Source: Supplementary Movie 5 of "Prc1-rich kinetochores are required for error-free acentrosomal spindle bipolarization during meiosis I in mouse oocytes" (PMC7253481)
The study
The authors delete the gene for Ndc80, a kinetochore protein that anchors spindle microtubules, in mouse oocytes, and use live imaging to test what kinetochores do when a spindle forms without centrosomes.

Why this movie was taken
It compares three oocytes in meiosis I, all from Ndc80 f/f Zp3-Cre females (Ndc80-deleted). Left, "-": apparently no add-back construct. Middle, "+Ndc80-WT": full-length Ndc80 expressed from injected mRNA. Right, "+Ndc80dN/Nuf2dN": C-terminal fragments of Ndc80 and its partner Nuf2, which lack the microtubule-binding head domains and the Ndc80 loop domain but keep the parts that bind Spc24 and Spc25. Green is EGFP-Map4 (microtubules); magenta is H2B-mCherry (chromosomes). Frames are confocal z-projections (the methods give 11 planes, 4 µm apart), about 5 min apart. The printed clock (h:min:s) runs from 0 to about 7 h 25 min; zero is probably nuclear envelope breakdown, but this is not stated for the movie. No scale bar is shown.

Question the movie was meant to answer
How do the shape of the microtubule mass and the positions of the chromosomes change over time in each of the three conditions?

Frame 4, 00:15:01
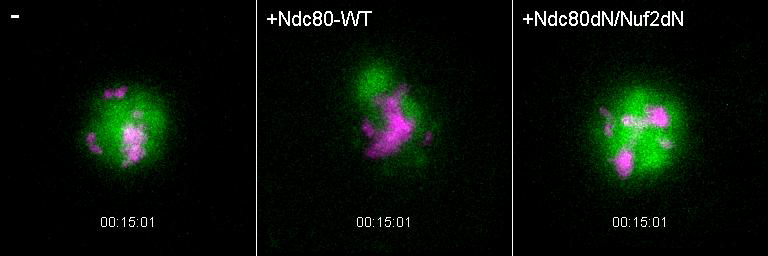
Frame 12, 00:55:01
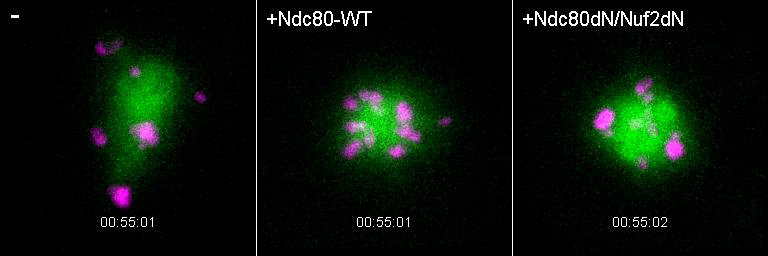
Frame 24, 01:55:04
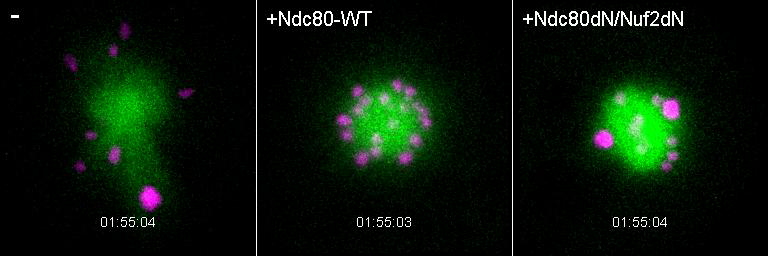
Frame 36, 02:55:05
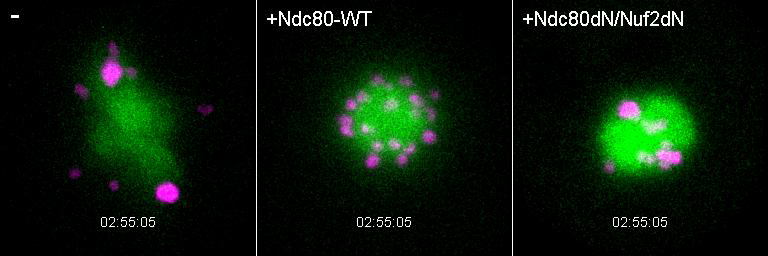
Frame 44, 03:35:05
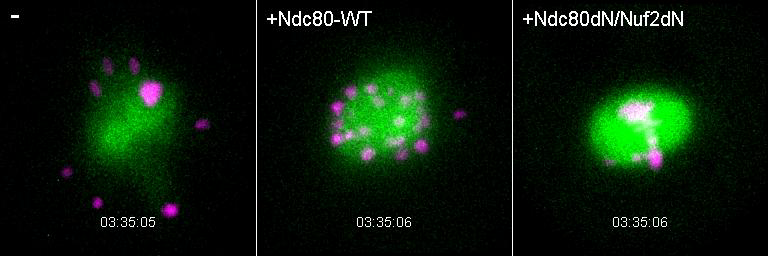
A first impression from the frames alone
The headless-fragment spindle turns in one sense for almost the whole movie, adding up to more than a full turn. Seen: the line joining the two large clumps can be followed smoothly through the sampled frames. The clump that starts upper right passes right (00:35), lower right (00:55), bottom (01:25), lower left (01:50), left (02:05), upper left (02:30) and top (03:10). By eye this is roughly 290 degrees, always clockwise as displayed. Turning nearly stops about 03:10-04:00, while the ellipsoid first lengthens. The long axis then turns the same way, from horizontal (04:10) through vertical (about 05:40) to a shallow opposite slant (07:15), about 160 degrees more, with at most small pauses or reversals around 06:25-06:50. The notes record separate turns but not one sustained sense. Random tumbling should reverse more often. Inference: a steady torque could come from cytoplasmic or actin flow, from chiral motor activity in the array, or from the whole oocyte rolling in the dish. The Ndc80-WT spindle turns only about 40 degrees (05:15-05:40) and then holds its direction. The array without Ndc80 shows no single sense. One oocyte cannot link rotation to the fragments.

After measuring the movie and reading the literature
The spindle turned with its surrounding cytoplasm
In one mouse egg the spindle seems to turn clockwise by well over a full circle in about seven hours, but dark spots in the cell fluid outside it turn with it, so the whole egg was probably rolling, although its edge could not be seen to prove this.

What could not be tested comes first. No cortex, zona or polar body can be identified in the field, so whole-oocyte rolling is inferred, not seen. Only one headless-fragment oocyte was available, and the first 17 frames have no usable landmark.

The first reader saw the spindle of that oocyte turn in one sense for nearly the whole film. That is correct in 1 of 1 such oocyte. At the full five-minute rate the two large chromosome clumps never swap, and the one that starts upper right sweeps clockwise through right, bottom, left and top by 03:10. Correlating the chromosome pattern between frames gives about 280 deg by frame 39 and 500 deg by frame 90, with 88% of steps clockwise and brief reversals near frames 43-48 and 66-68. The long axis of the microtubule mass turns the same way. None of eight other oocytes, two in this film and six in Movies 1, 6 and 9, shows this; their net turns are about -100 to +110 deg.

The question is what turned. With raised contrast the dim cytoplasm shows two dark patches that orbit the spindle clockwise. Over frames 18-54 the larger turns 201 deg and the chromosomes 216 deg, both slowing at frames 36-50. The background annulus itself turns 294 deg in green and 301 deg in red over frames 20-80, against -20 to +55 deg in four other oocytes. So for most of the film the spindle turns with its cytoplasm, not against it.

Two measurements fit less well. Over frames 14-18 the tracked patch stays still while the chromosomes move 50 deg, though it is barely visible then. Over frames 58-78 it gains about 63 deg on the chromosomes, when chromosomes redistribute and the spindle tilts; I did not show that this accounts for all of it.

The simplest account is that this loose oocyte rolled in the dish (about 78%). Specimens that do not adhere can rotate during live imaging, and the Methods mention autofocus but no rotation control. Circulation of the interior under a still cortex remains possible (about 15%). A spindle-made torque as the main cause is unlikely (about 4%).

I found no report of the rotation in the paper's text, Fig. 1 or the searched supplements; its shape scores ignore orientation. Published spindle rotations that I opened are different: a turn relative to the cortex at meiosis II and twist within mitotic bundles. Nothing links the motion to the fragments.

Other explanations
1. Bulk rotation of the inner cytoplasm under a stationary cortex, about 15%. For: gives the same co-rotation, and the cortex was not seen. Against: no obvious shear by eye; streaming reported in mouse oocytes at meiosis II runs towards or away from the polarised cortex (PMC8448345). Test: cortical landmarks.
2. Torque made by the spindle itself, or by loss of the Ndc80 head, turning the spindle against its cytoplasm, about 4% as the main cause. Against: patch 201 deg and chromosomes 216 deg over frames 18-54. For: the late drift and the untested first 17 frames leave room for a contribution of tens of degrees, though the drift is the cytoplasm gaining on the chromosomes.
3. Image handling, about 2%. Panels are re-centred, but padding stays square to the frame, so frames were not rotated on assembly.
4. Identity or tracking error, under 1% for the rotation itself: excluded by viewing and two measures.

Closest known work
Nearest: PMC10107647 (opened): mouse embryos and other specimens that do not adhere can rotate in 3D during live imaging. Same: passive turning of a loose specimen. Differs: embryos and organoids, no oocyte and no angle trace. What is left as new is only one oocyte's trace with a cytoplasmic landmark, not a new mechanism.
PMC8448345 (opened): spindle rotation in mouse oocytes at anaphase II from furrow contraction and cortical attraction, about 50 deg relative to the cortex. Differs: meiosis II, limited turn.
PMC6120957 (opened): mitotic spindles are chiral through torques in bundles. Differs: twist along the spindle axis.
PMC7054987 (abstract only): active diffusion centres large objects in mouse oocytes; abstract mentions no persistent rotation.

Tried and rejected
A first patch track from local minima gave 236 against 264 deg over frames 26-86 but appears to jump from the smaller to the larger patch near frame 54; replaced by a lowest-darkness path free to turn either way. That path, run on the smaller patch, jumped to the larger near frame 37 (whole-track slope 0.67), so only frames 24-36 are used. My first draft quoted 382 against 395 deg over frames 14-86; that agreement is partly luck, since an early lag and a late gain cancel, so it is no longer used as evidence. Oocyte edge sought at gain 8, not identifiable. The background measure is weak in the other oocytes, where the masked spindle's halo and vignetting dominate.

